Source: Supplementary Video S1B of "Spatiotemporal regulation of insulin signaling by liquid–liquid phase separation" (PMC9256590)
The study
The authors ask whether components of the insulin signalling pathway can undergo liquid–liquid phase separation, using sequence-based prediction, light-controlled fusion proteins in living cells and purified proteins in vitro.

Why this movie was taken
It is one of four example movies (a–d), each testing a different insulin-related protein in the same light-controlled assay. Here the protein is ACLY, fused to green fluorescent protein (GFP) and to Cry2PHR, a light-sensitive domain that can self-associate when exposed to blue light; the fusion is called optoACLY. Living Cos-7 cells (African green monkey kidney, fibroblast-like) expressing it are illuminated with blue light. Green shows where optoACLY is; there is no other marker. Single panel with several cells in view. Scale bar 25 µm. No clock is printed, and the frame interval and total duration are not stated; nor is it stated exactly when illumination began relative to the first frame.

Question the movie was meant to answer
Does the distribution of optoACLY within cells change during blue-light illumination, and if so how, where and in which cells?

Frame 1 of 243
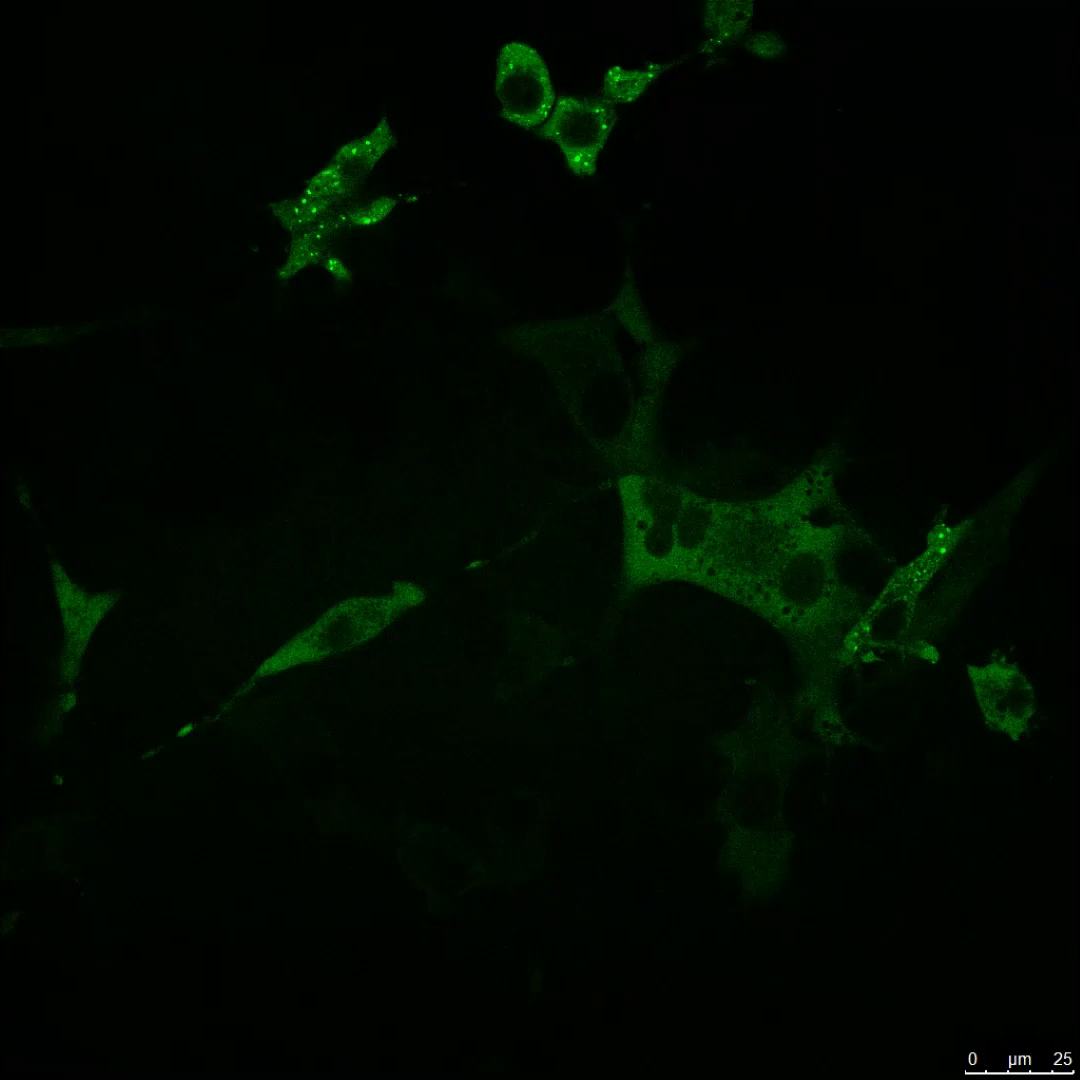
ATP-citrate lyase (ACLY) normally works as a cytosolic homotetramer, splitting citrate exported from mitochondria to supply acetyl-CoA for lipid synthesis and protein acetylation; in other work, insulin acts on it through AKT phosphorylation. Here each Cos-7 cell carries ACLY fused to GFP and Cry2PHR. Blue light lets Cry2PHR self-associate, and because ACLY already tetramerises, each complex could carry several light-sensitive domains. The experiment asks whether this added, switchable valence drives optoACLY out of its dispersed pool into condensates.

At the start, the cells are in different states. The large spread cell holds optoACLY almost evenly through its cytoplasm, with large, dimmer compartments, at least one probably a nucleus, and many small round voids, probably vacuoles or lipid droplets, that exclude it. The spindle-shaped cell is also largely diffuse. The compact, brighter cells in the upper groups, and the thin cell beside the spread one, already contain bright cytoplasmic puncta, while the round nuclear areas in the upper cells stay dark. Higher optoACLY concentration could favour this early assembly, but earlier light exposure, including GFP excitation itself, or pre-existing aggregates or stress in these shrunken cells could also explain it. The diffuse cells therefore offer the cleanest test of light-induced clustering.

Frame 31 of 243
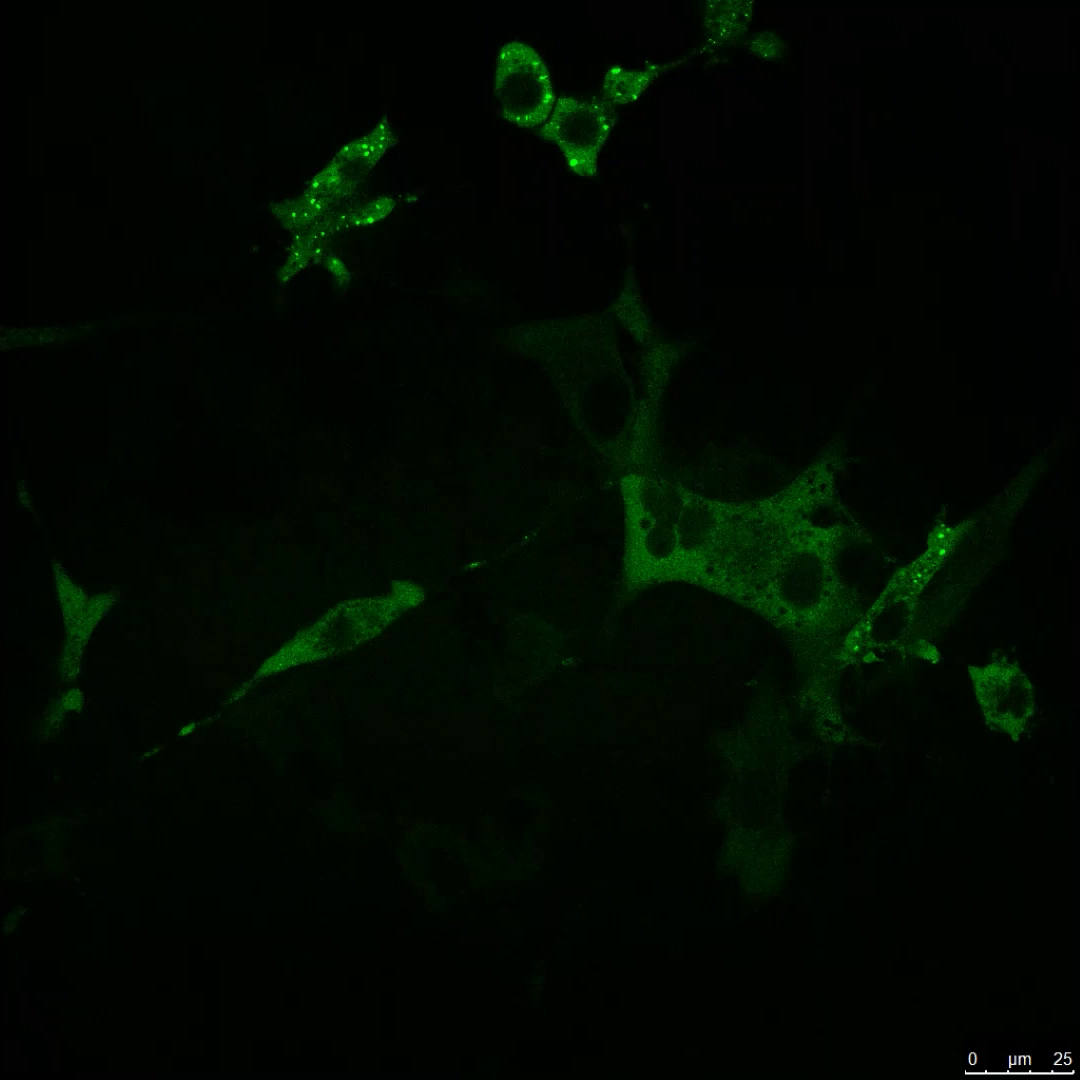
The light-sensitive optoACLY pool has not yet switched over in the diffuse cells. The large spread cell holds no more bright puncta than at the start, and it and the spindle-shaped cell remain essentially dispersed. ACLY's tetramers plus activated Cry2PHR are therefore probably still below the threshold for visible condensates at these concentrations, or illumination has been too brief.

The compact cells that began with puncta are more dynamic. In the upper-left group, both lobes already carried puncta at the start; the spots along the margin of the larger lobe gather into one bright body with a smaller neighbour, while those in the small lower lobe fade, probably by leaving the focal plane. In the tip of one upper cell, two neighbouring spots touch, join as a dumbbell and become a single compact body over a few scans. This sequence, visible between frames 8 and 17, looks like liquid-like fusion, although one spot sliding over the other is not excluded. Their nuclear areas remain dark, so clustering stays cytoplasmic.

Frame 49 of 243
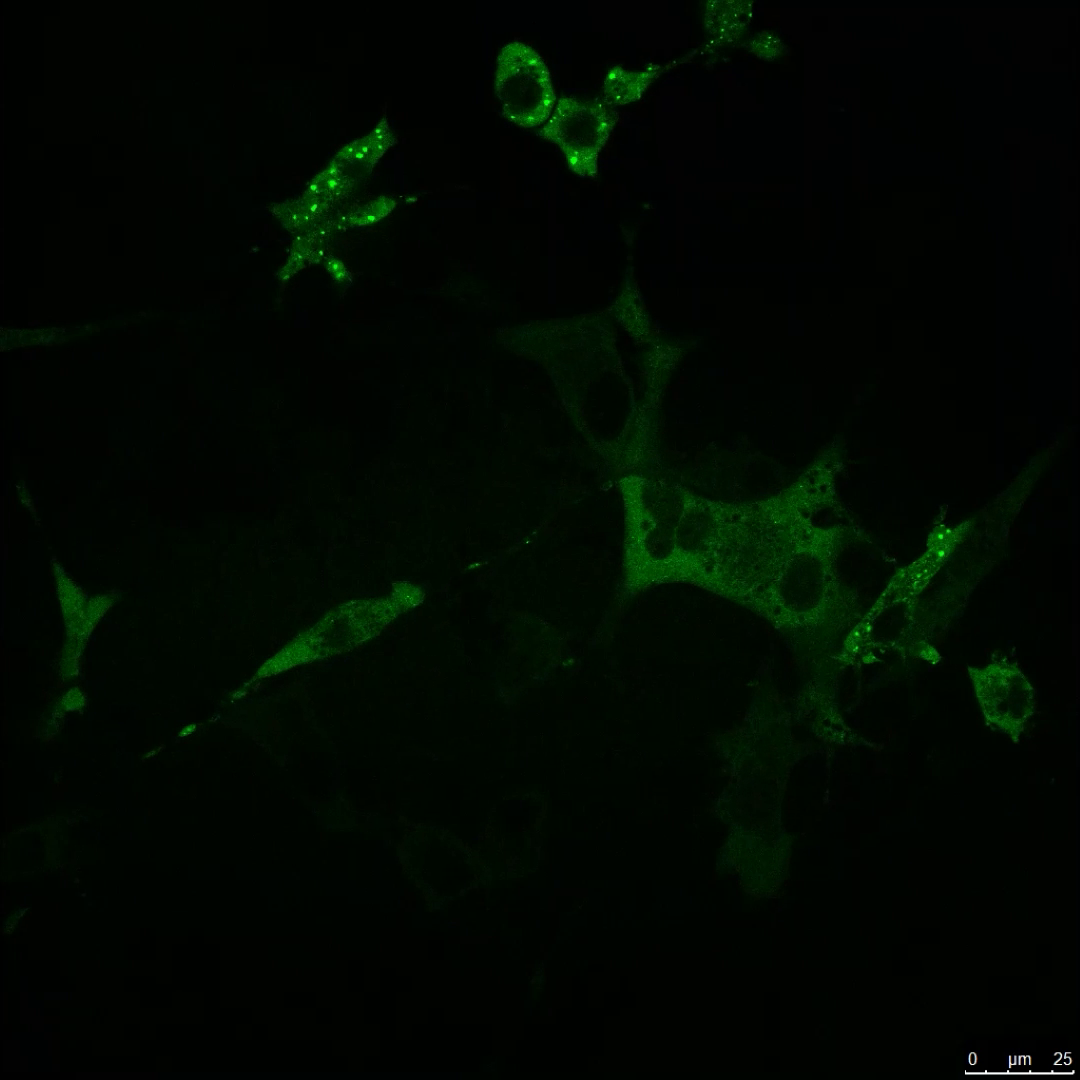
OptoACLY assemblies appear to be coarsening slowly in one group that already had them, while the diffuse cells have barely begun to switch. In the upper-left group, the number of bright puncta falls slightly while the protein held in them rises, and the puncta of the small lower lobe, out of view shortly before, are again distinct. The joined upper cells show no clear net change. Collision and fusion, or growth of large assemblies at the expense of small ones, could explain the first group. Both would suit a liquid-like state, but no clean merger can be followed in this interval, and clumping or focal movement remains possible.

The large spread cell keeps optoACLY dispersed around its vacuole-like voids, which shift slightly. The spindle-shaped cell also stays largely diffuse despite fairly strong signal, with at most a first small spot in its blunt end, so expression level alone may not decide which cells cluster; cell state or earlier nucleation probably contributes, although cell thickness complicates comparing brightness.

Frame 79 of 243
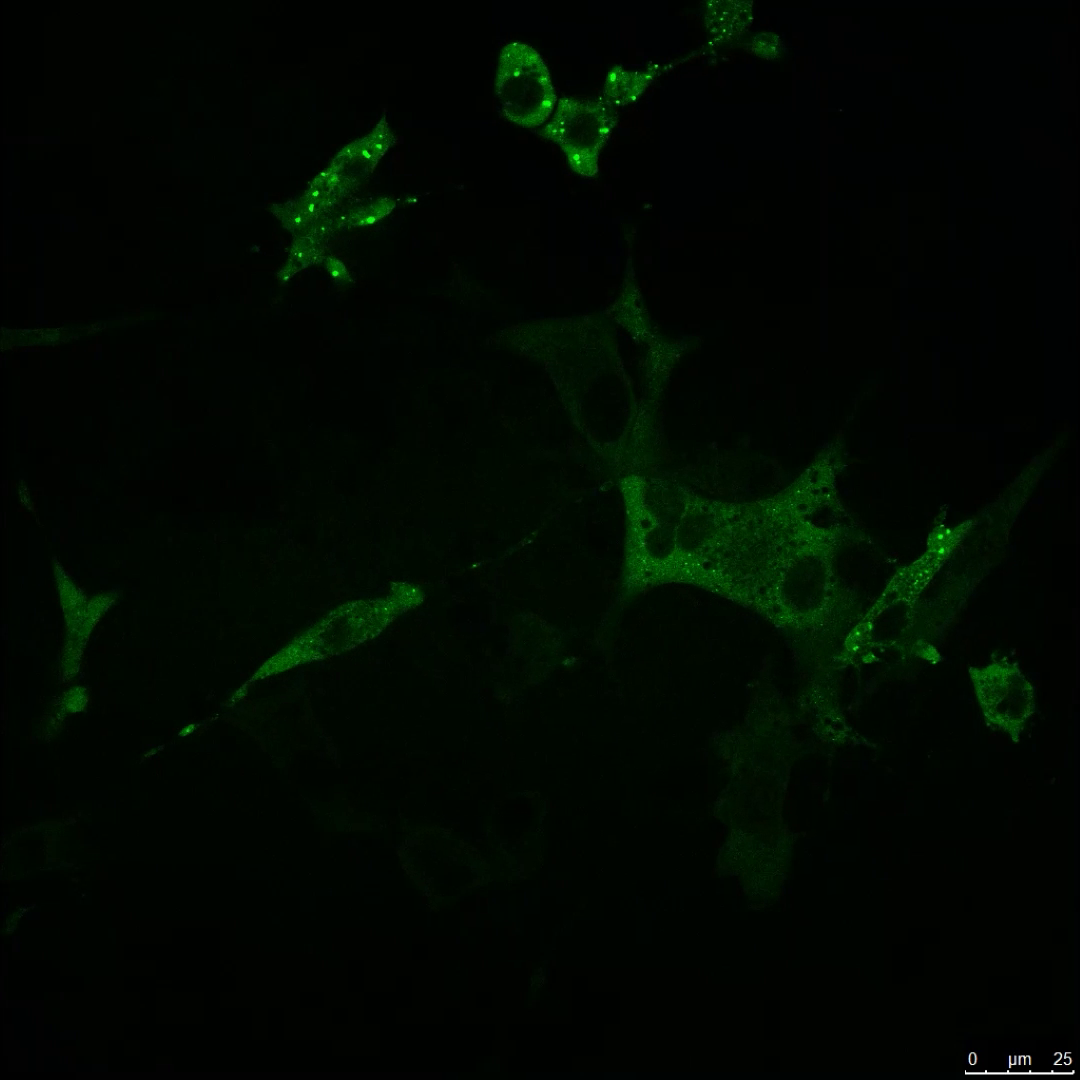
OptoACLY is now starting to cluster in cells that began diffuse. In the large spread cell, fine bright specks build up gradually from about frame 60 and persist throughout the cytoplasm between the vacuole-like voids, with roughly four times as many bright puncta as before, while the nucleus-like compartments stay free of them. Many small sites appearing together suggest widespread nucleation, probably as activated Cry2PHR links ACLY tetramers into larger networks; the diffuse pool is not measurably reduced. The spindle-shaped cell switches at about the same time, gaining several small puncta in its blunt end and body.

The narrow branched cell above the spread one gains faint specks, whereas its dimmer triangular neighbour stays smooth, as a concentration threshold would predict; in other work, Cry2 clustering rises with its intracellular concentration (PMC5482817). Weak signal could still hide small clusters there.

In the upper-left group, the bright puncta fall in number while rounded ones persist. Fusion or exchange of protein from small to large droplets could explain this, but focal movement could also remove specks from view.

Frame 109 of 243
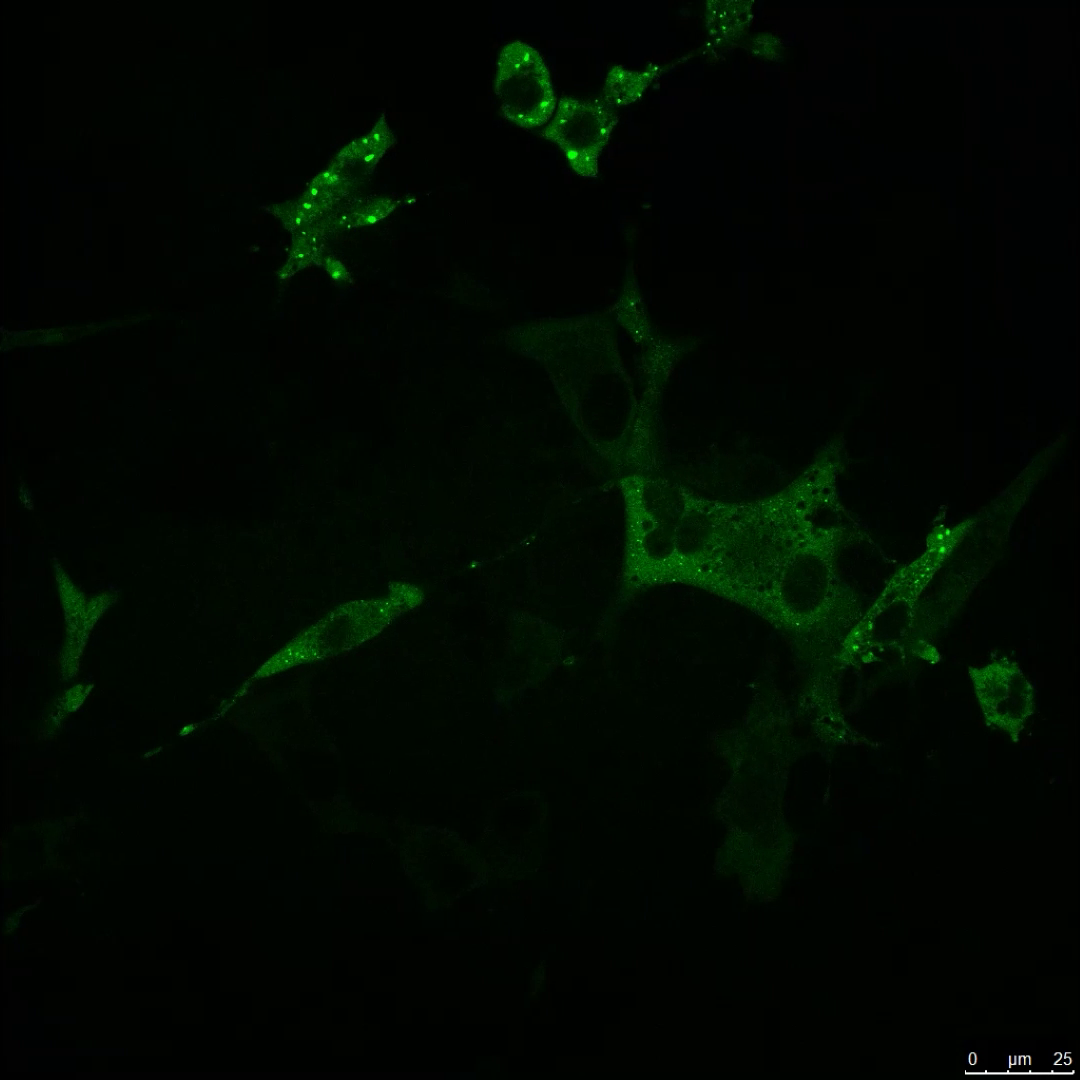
OptoACLY clustering in the initially diffuse cells is moving from faint nucleation to visible growth. In the large spread cell, the fine specks sharpen gradually into discrete puncta, and the area they occupy nearly doubles, most clearly along its lower margin and beside the nucleus-like compartments, which remain free of them. The spindle-shaped cell keeps pace, with more and larger puncta clustered in its tapering body. The narrow branched cell above the spread one lags but now carries its first bold puncta near its upper end. Small clusters are probably recruiting more ACLY tetramers from the still substantial diffuse pool while light keeps Cry2PHR active.

The triangular cell stays smooth, but so largely does the forked cell, although it appears brighter than the branched one. This weakens a simple concentration-threshold reading, unless thickness distorts the comparison.

In the compact groups, large assemblies persist among smaller specks. In the lower tip of the joined upper cells, a small spot touches the large one near frame 80 and is absorbed within a few scans; the combined signal is roughly kept and the body becomes round again. That is what fusion of liquid-like droplets should look like, although a single optical plane cannot exclude overlap.

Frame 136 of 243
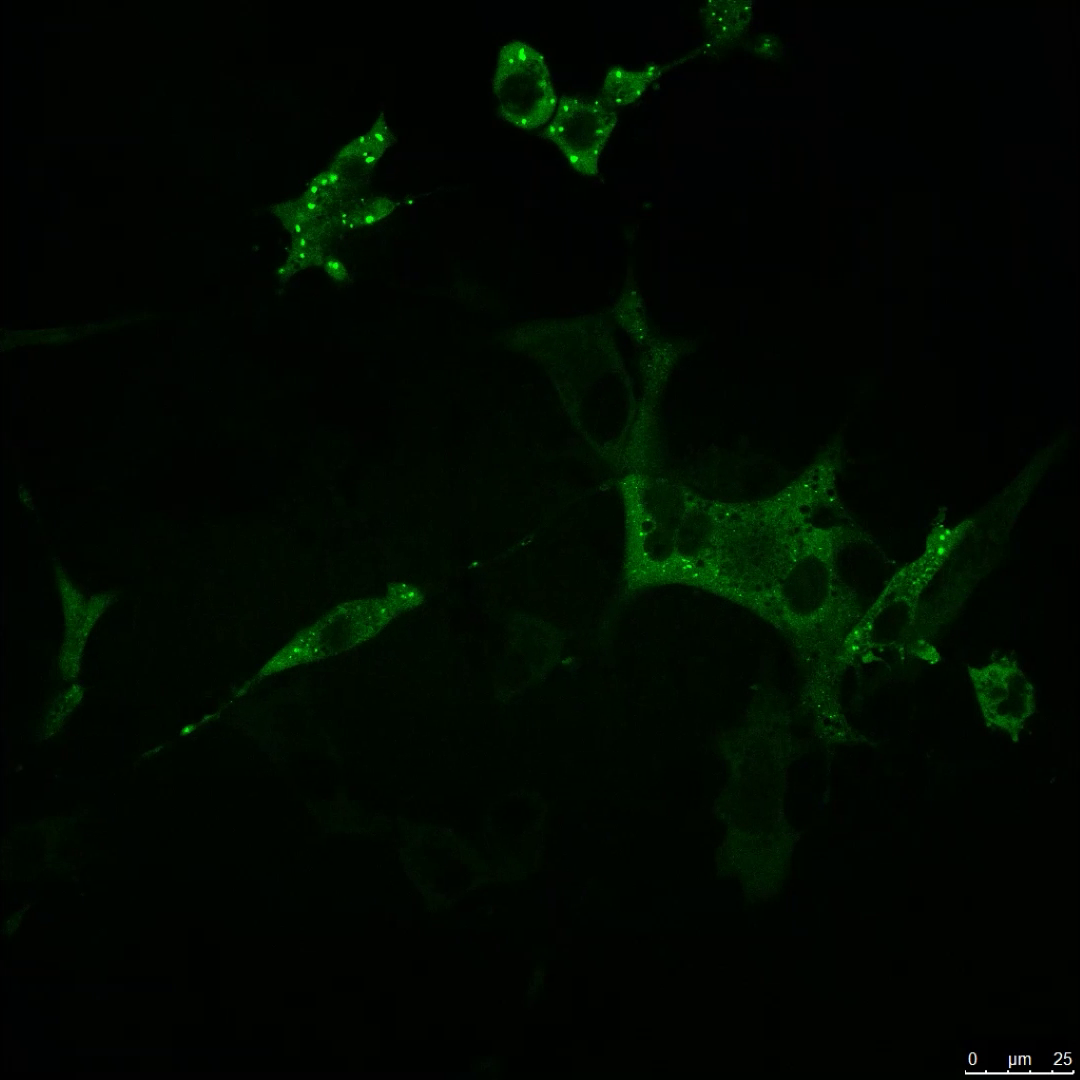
OptoACLY in the large spread cell is forming more clusters and larger ones at the same time. Bright puncta rise in number by well over half and the area they cover nearly doubles, along the lower left margin, beside the vacuole-like voids and in the upper arm, while the nucleus-like compartments stay free of them. New nucleation is therefore continuing while clusters that have already formed probably capture free ACLY tetramers and meet neighbours. The protein between them is as bright as before, so assembly is partial.

The spindle-shaped cell advances too, with several bold puncta now in its blunt end and body. The branched cell has a few distinct puncta at its upper end but mostly small specks elsewhere, and the triangular and forked cells remain largely smooth, so the response still differs between cells under the same illumination.

In the upper-left group, the number of bright puncta no longer falls, but those present hold slightly more of the cell's protein. This suits slow recruitment more than continued merging, although focal changes in these rounded cells could contribute, and without a recovery test it does not show that the assemblies are liquid.

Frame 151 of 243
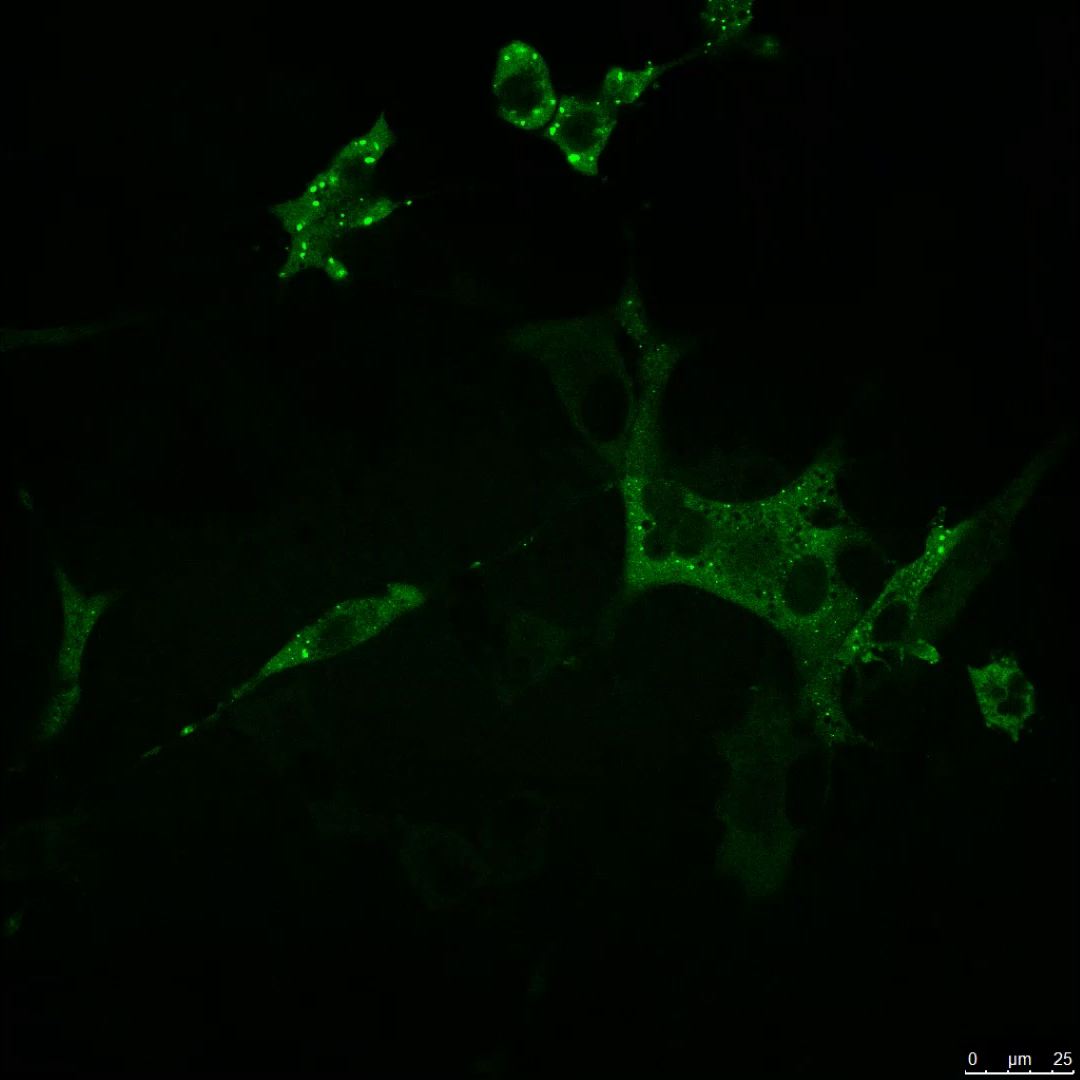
OptoACLY assembly is still advancing in the large spread cell while it spreads to slower ones. Between the vacuole-like voids and along the lower margin of the spread cell, the bright puncta again increase by about a third, with a strong diffuse pool and nucleus-like compartments still free of them. Nucleation and growth therefore continue together there. In the branched cell, specks appear farther down the narrow body. The forked cell, largely smooth before, now has several small specks and one or two distinct puncta, so its earlier smoothness looks like delay rather than resistance. The dim triangular cell still lacks clear puncta, which again fits a concentration threshold, with cell state probably adjusting the timing.

The spindle-shaped cell keeps bright puncta in its body, but the spots in its blunt end disappear as that end changes shape. Transport or dissolution could explain this, but a shift of that end out of the focal plane is as likely.

